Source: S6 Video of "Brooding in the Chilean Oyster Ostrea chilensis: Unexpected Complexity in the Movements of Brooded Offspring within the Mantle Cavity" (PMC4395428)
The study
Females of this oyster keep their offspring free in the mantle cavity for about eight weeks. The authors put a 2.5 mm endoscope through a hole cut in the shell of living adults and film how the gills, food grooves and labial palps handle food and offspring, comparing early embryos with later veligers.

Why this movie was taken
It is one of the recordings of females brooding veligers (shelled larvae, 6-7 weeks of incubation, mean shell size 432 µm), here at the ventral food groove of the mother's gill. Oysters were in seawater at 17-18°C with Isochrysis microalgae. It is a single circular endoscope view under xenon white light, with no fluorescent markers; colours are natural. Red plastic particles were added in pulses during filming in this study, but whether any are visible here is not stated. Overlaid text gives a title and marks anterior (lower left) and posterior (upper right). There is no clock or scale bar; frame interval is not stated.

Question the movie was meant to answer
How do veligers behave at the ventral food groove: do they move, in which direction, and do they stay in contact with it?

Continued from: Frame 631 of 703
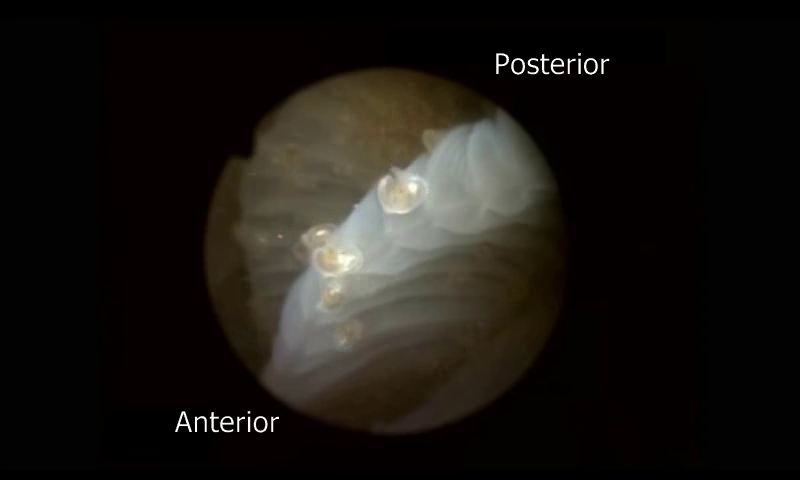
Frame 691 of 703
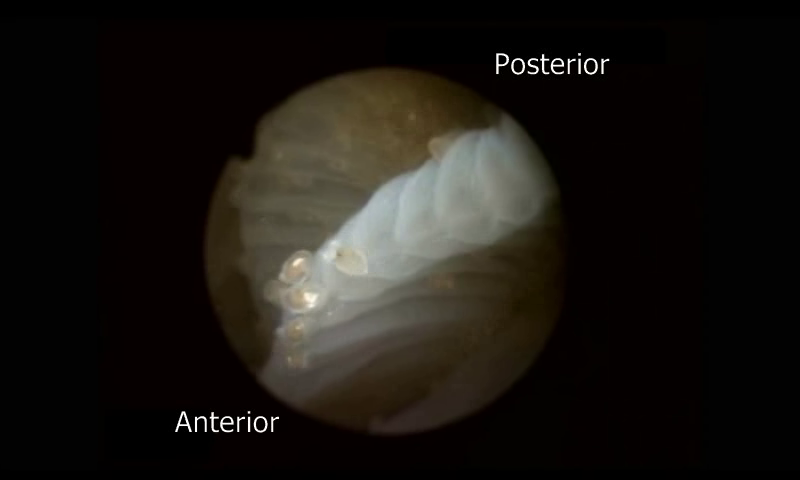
The mother's groove has carried the recovered straggler toward her mouth fast enough to close on the larvae ahead. It advanced nearly two shell lengths on the near face while the pair made about one, narrowing the gap between them. It also turned early from its broad, glassy face to a narrow, pointed profile, with pale lobes at the end toward the gill edge. These lobes are probably the velum, though adhering mucus could look similar. Velar thrust, or a shift onto a faster ciliary tract, could explain its pace; part of the difference is perspective, since the pair is farther along the receding margin.

The far-side larva now advanced almost as far as the pair, so its earlier lag was temporary. The probable veliger over the plicae kept pace too, perhaps in the same flow. The gill margin reshaped during this interval, its scallops becoming more distinct as it drew back from the free edge by roughly a third of a shell length. That retraction runs across the groove, not along it, so it does not account for the shared anterior movement. The tan body at the posterior edge barely moved, so conveyance remains selective even among larvae at the margin.

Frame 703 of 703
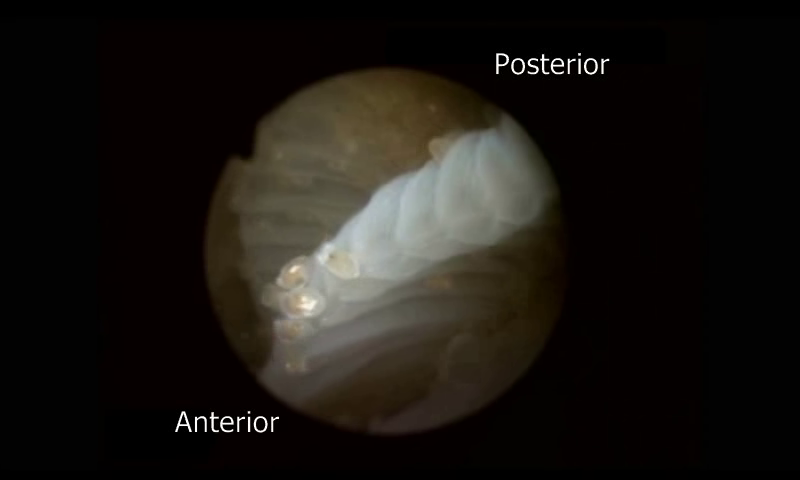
The mother's groove is still carrying larvae toward her mouth as the recording ends. In 12 frames the straggler slid roughly a quarter of its shell length anteriorly on the near face, pale lobes leading, while its pointed outline broadened slightly as if it were turning. The shiny larvae ahead crept less and stayed close together, so they may be bunching as the straggler closes in. The plicae barely shifted, so this is transport over the gill. The posterior tan body again held its place. A faint, rounded translucent body appeared off the near face, probably another veliger close to the endoscope and out of focus.

Taken together, the movie supports anterior transport along the ventral groove, probably driven by maternal cilia, but contact is not permanent: larvae can stall, turn, leave the margin or move posteriorly. How much the velum contributes remains unresolved, and the movie does not show what happens to larvae beyond the view.

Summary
The mother's gill collects food, and its ventral margin also carries her shelled larvae toward her mouth. From frames 1 to 251 one veliger, labelled by the authors, slid the length of the visible margin anteriorly without turning over, a pale band, probably its velum, held foremost. The gill beneath shifted far less. Flecks took the same path at nearly the same pace, so maternal cilia, perhaps with mucus, probably supply most of the drive.

By frame 341 another larva had arrived with a flared end, also probably velum, and it travelled about five shell lengths by frame 431. From about frame 477 several larvae came to the posterior margin. Two were carried together along the near face. A third stayed on the edge, stalled while projecting off it (frame 547), came onto the near face by frame 631 and closed on those ahead by frame 703.

Other larvae paused, slipped back or left the margin, or moved across the plicae in varied directions. Late reshaping of the gill drew the margin back from its edge, not along the groove, so it does not explain transport. With no known frame interval, speeds cannot be given.

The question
The movie answers this largely. Veligers move, and those on the near face of the groove margin move anteriorly, toward the palps (frames 1-251, 477-703); another rode the edge itself the same way (341-517). Contact is usual during transport but not permanent. The labelled larva stayed on the margin until it neared the limit of view. In contrast, a far-side body slipped posteriorly by more than a shell length (431-461), and two larvae left the margin and moved posteriorly (about 523-547). Some larvae at the edge barely advanced, including two on the far side through much of the first half.

The movie does not show how much larvae contribute by swimming, since velar cilia are unresolved. Nor does it show arrival at the palps.

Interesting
1. A larva on the posterior edge stalled with its probable velum open while two on the near face beside it were carried on; it advanced at their pace only after coming onto the near face (frames 517-631). Contact with a ciliated tract may govern transport. Moderately sure, from one clear case. Test: compare live veligers, anaesthetised veligers and empty shells on the groove.

2. Every passenger appears to slow as the margin recedes, but compared at the same place, flecks and the labelled veliger differ little: the flecks moved at roughly 0.8-0.9 of the larva's pace. Maternal cilia may therefore set one pace for particles of very different size, with at most a small velar bonus. Fairly sure of the match; the cause is a guess. A later larva with its velum open (341-431) looked somewhat faster, with low confidence because it rode a different lip of the edge. Test: calibrated, high-speed tracking with larval-sized beads and velar state scored.

3. Two larvae left the gill edge within a few frames and moved posteriorly at about two to four times groove pace (about 523-547), without a matching movement of the plicae. A shared current is likely, and the authors title a companion recording as a female counter-current dispersing veligers to the inhalant area. Brood may recirculate between groove and mantle water, perhaps with repeated access to food. The movements are fairly sure; recirculation of these larvae is a guess. Test: follow individually marked larvae with several endoscopes, tracing water with neutrally buoyant particles.

